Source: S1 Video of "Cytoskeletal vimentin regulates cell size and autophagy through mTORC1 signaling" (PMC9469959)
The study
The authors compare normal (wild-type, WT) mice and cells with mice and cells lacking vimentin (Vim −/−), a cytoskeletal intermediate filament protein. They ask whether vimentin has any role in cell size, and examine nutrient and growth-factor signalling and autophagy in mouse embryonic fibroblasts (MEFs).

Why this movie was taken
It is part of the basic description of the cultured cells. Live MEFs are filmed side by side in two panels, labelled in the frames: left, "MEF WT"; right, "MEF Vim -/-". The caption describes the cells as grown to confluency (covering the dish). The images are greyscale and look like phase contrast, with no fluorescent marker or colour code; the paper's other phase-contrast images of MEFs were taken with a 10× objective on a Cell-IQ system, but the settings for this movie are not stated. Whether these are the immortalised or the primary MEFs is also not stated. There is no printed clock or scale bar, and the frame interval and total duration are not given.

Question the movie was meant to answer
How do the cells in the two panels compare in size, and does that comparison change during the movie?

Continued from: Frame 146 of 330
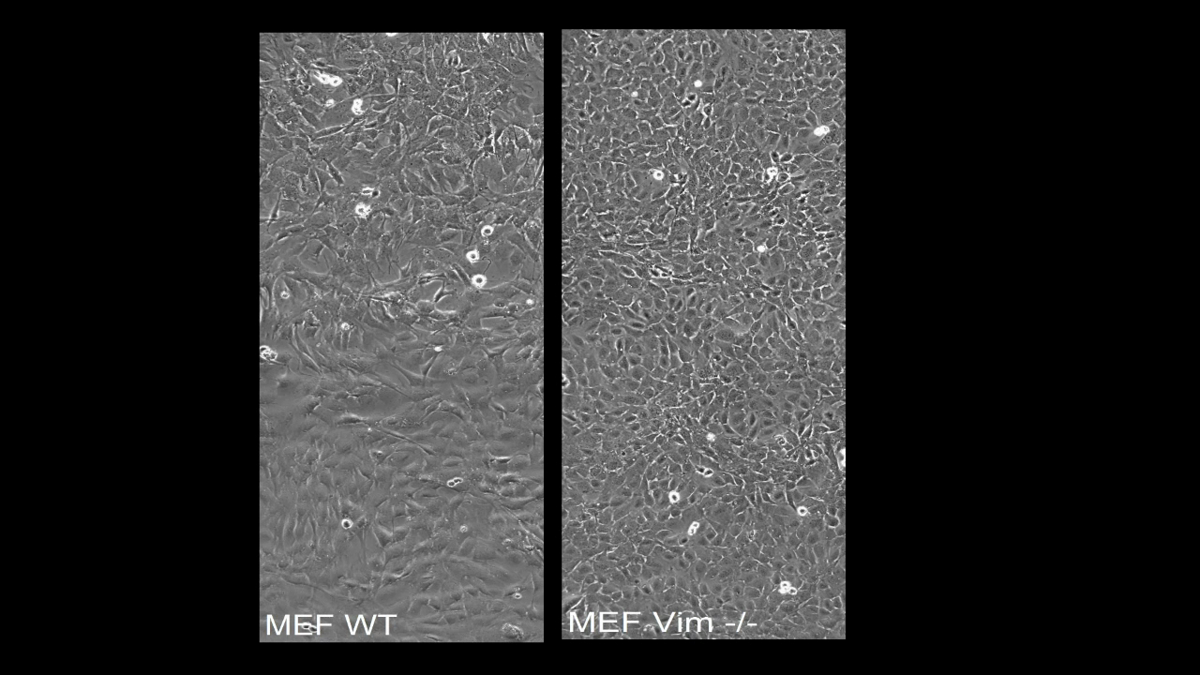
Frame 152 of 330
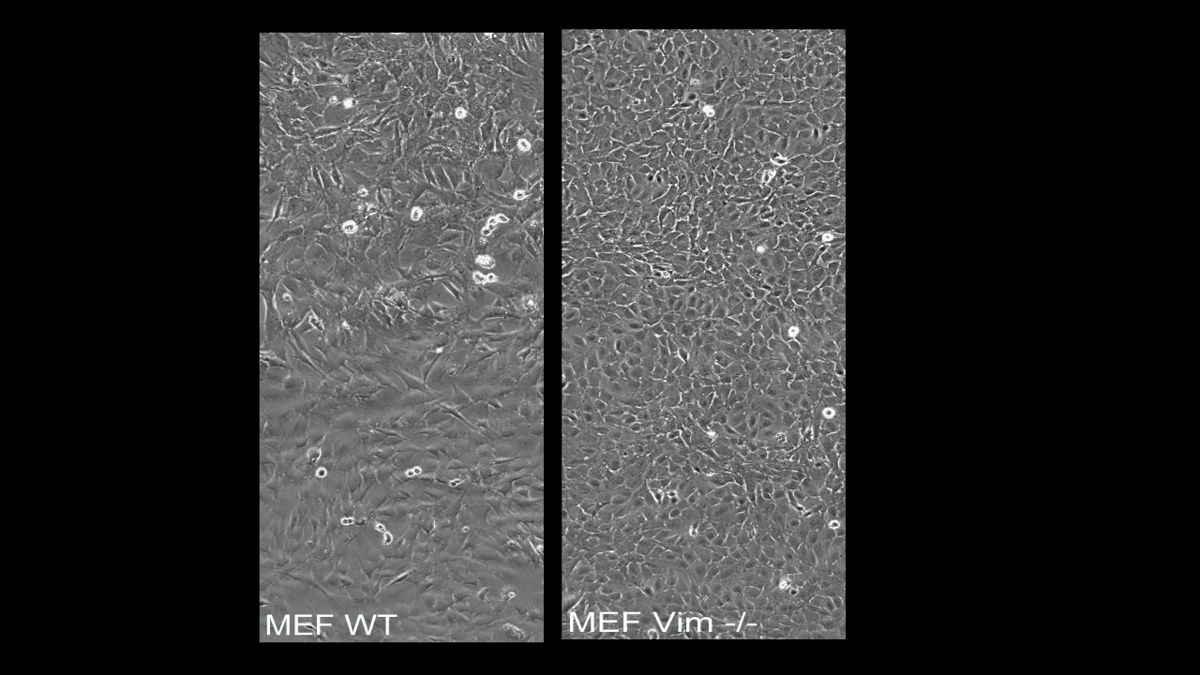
WT fibroblasts are in a local burst of mitosis. The three cells rounded in a row near the right side divide at almost the same time: the lowest becomes a clear pair, the uppermost gives way to a chain of bodies, and the middle one stays a bubbly, lobed mass. Membrane blebbing can accompany cytokinesis as well as apoptosis, so its fate is open. Lower down, a drawn-in cell and two round ones become pairs, while several more round up in the upper sheet. The lobed WT body left of centre breaks into granular remnants beside a round cell, suggesting death, although a mitotic cell may have been superimposed.

Vim −/− cells complete the same cycle. Those rounded high and low in the sheet become pairs or dark, flattened daughters, and two near the right side finish rounding. The small bright body at upper mid-height persists, probably dead.

With this, every cell in both sheets has reached exactly the arrangement that opened the movie. The images since the jump therefore show the culture just before that opening, and they explain its bright WT cluster: it came from neighbouring cells rounding and dividing together. The WT–knockout footprint difference was already present throughout this earlier stretch.

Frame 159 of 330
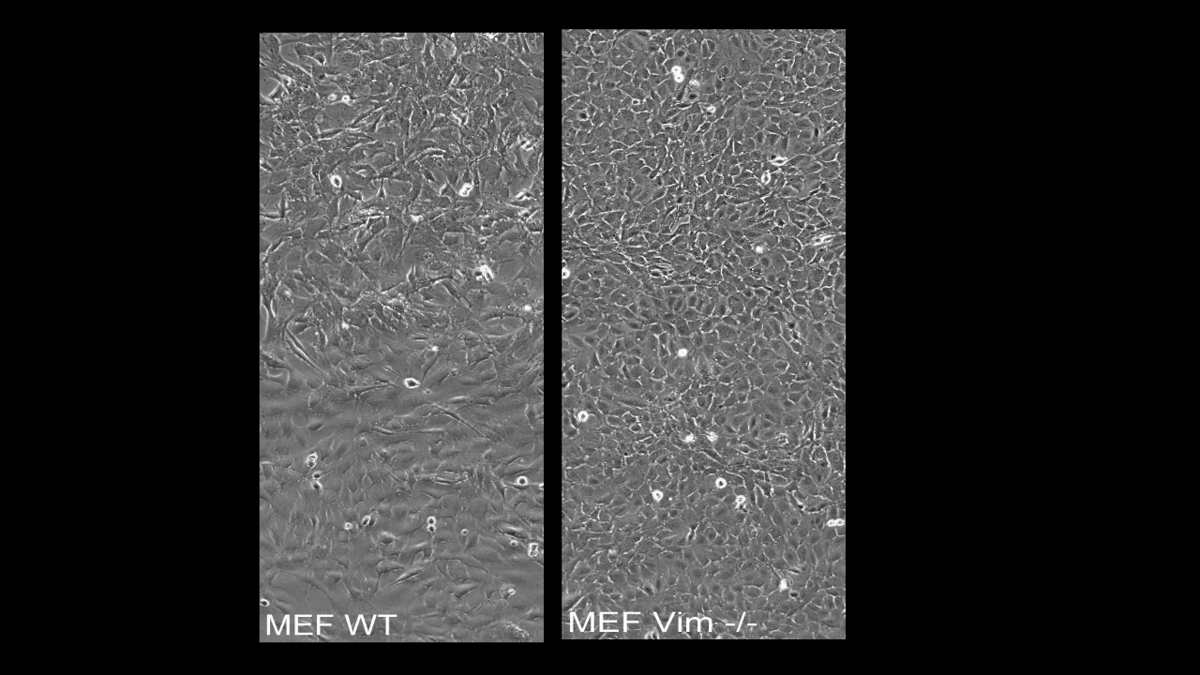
WT fibroblasts are coming out of the local burst of mitosis and re-adhering. These are the same images that opened the movie, so the divisions here are the ones already seen there, not additional ones. Knowing what came before makes them easier to read. The uppermost of the three dividing cells near the right side flattens almost completely, and the round cells above them pair or elongate and then spread. The lowest two collapse into one small, irregular bright cluster. The bubbly middle cell can no longer be traced separately, so its fate stays open. Left of centre, the round cell becomes an elongated bright mass that flattens, favouring division. The granular remnants beside it merge into this activity, so the earlier suggestion of death there is less secure. Farther down, a newly rounded cell cleaves.

Vim −/− cells also complete the cycle. One high in the sheet rounds and becomes a pair, while one right of centre pairs and disappears into the mosaic. A round cell just below the middle persists without visible cleavage, and the small bright body at upper mid-height is unchanged.

Re-adhering daughters rejoin sheets that still differ in footprint: broad WT cells, small knockout polygons.

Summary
MEFs hold a confluent sheet through adhesion and actomyosin tension. To divide, a cell rounds up, cleaves and respreads. Vimentin filaments normally add resilience to this system. No clock is given, so times are frame numbers.

The movie is a loop. One recording of 44 images, about 150 frames, plays a little over twice to frame 330. The culture's earliest images are at frames 131–151, followed by 1–130; the later frames repeat them. In that order both genotypes kept dividing despite confluency. Bright rounded bodies rose from about 9 to 18 per image in the WT and 12 to 17 in the Vim −/− between the first and last thirds, though some are debris. WT mitoses clustered near the right side (146–152), on the left (73–80) and low in the sheet (125); knockout mitoses surged around 104–111. A few small bright bodies persisted, probably dead or stalled. WT cells crowded and realigned in the upper sheet. Most knockout cells stayed small polygons, but a band of slender, stacked cells formed above mid-height, clear by frame 53.

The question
Vim −/− cells cover clearly less dish each than WT cells, provided the magnifications match. Frames 1, 53, 91, 125 and 132 show small, bright-edged polygons beside broad, overlapping WT cells. The contrast persists with no visible overall change. Local exceptions occur: narrow, crowded WT daughters near frame 98, the slender knockout band, and rare broad knockout cells late on. Replays are not independent confirmation.

The movie answers the question partly. The footprint difference and its persistence are clear by eye, but WT borders are too hard to trace for a reliable area ratio. Volume, cell mass, and any link to growth signalling or autophagy cannot be read here. Denser seeding or weaker spreading could contribute.

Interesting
1. *Rounded mitotic cells differ less than spread cells.* Rounded WT cells measured about 1–10% wider, depending on where the bright edge was drawn. A difference near 10% would be about a third in volume, so a volume effect is not excluded. In other work, vimentin-null MEFs had a larger mean spread area than WT [PMC11285968], and vimentin-knockout corneal fibroblasts spread almost normally [PMC11240817]. Small footprints are therefore not a universal result of losing vimentin; density, cell line or growth could matter. Low confidence. Measure suspended-cell and mitotic volumes, and footprints at matched density.

2. *The knockout sheet rearranges less.* Small patches shifted about half as far between images as in the WT, while WT cells align and slide (notably frame 53). Vimentin-null MEFs polarise and migrate less well elsewhere [PMC11285968]. Stronger adhesion, crowding or differences between lines could also explain it. Moderate confidence in the pattern, low in its cause. Track cells at matched density, stain cadherins and actin, and re-express vimentin.

3. *Mitoses occur in patches and become more frequent in both crowded sheets.* Related cells may cycle together, or local conditions may trigger division; immortalisation could weaken contact inhibition. Confident that division continues, less so that clustering exceeds chance. Trace lineages with a cell-cycle reporter and test clustering statistically, counting the repeated footage once.

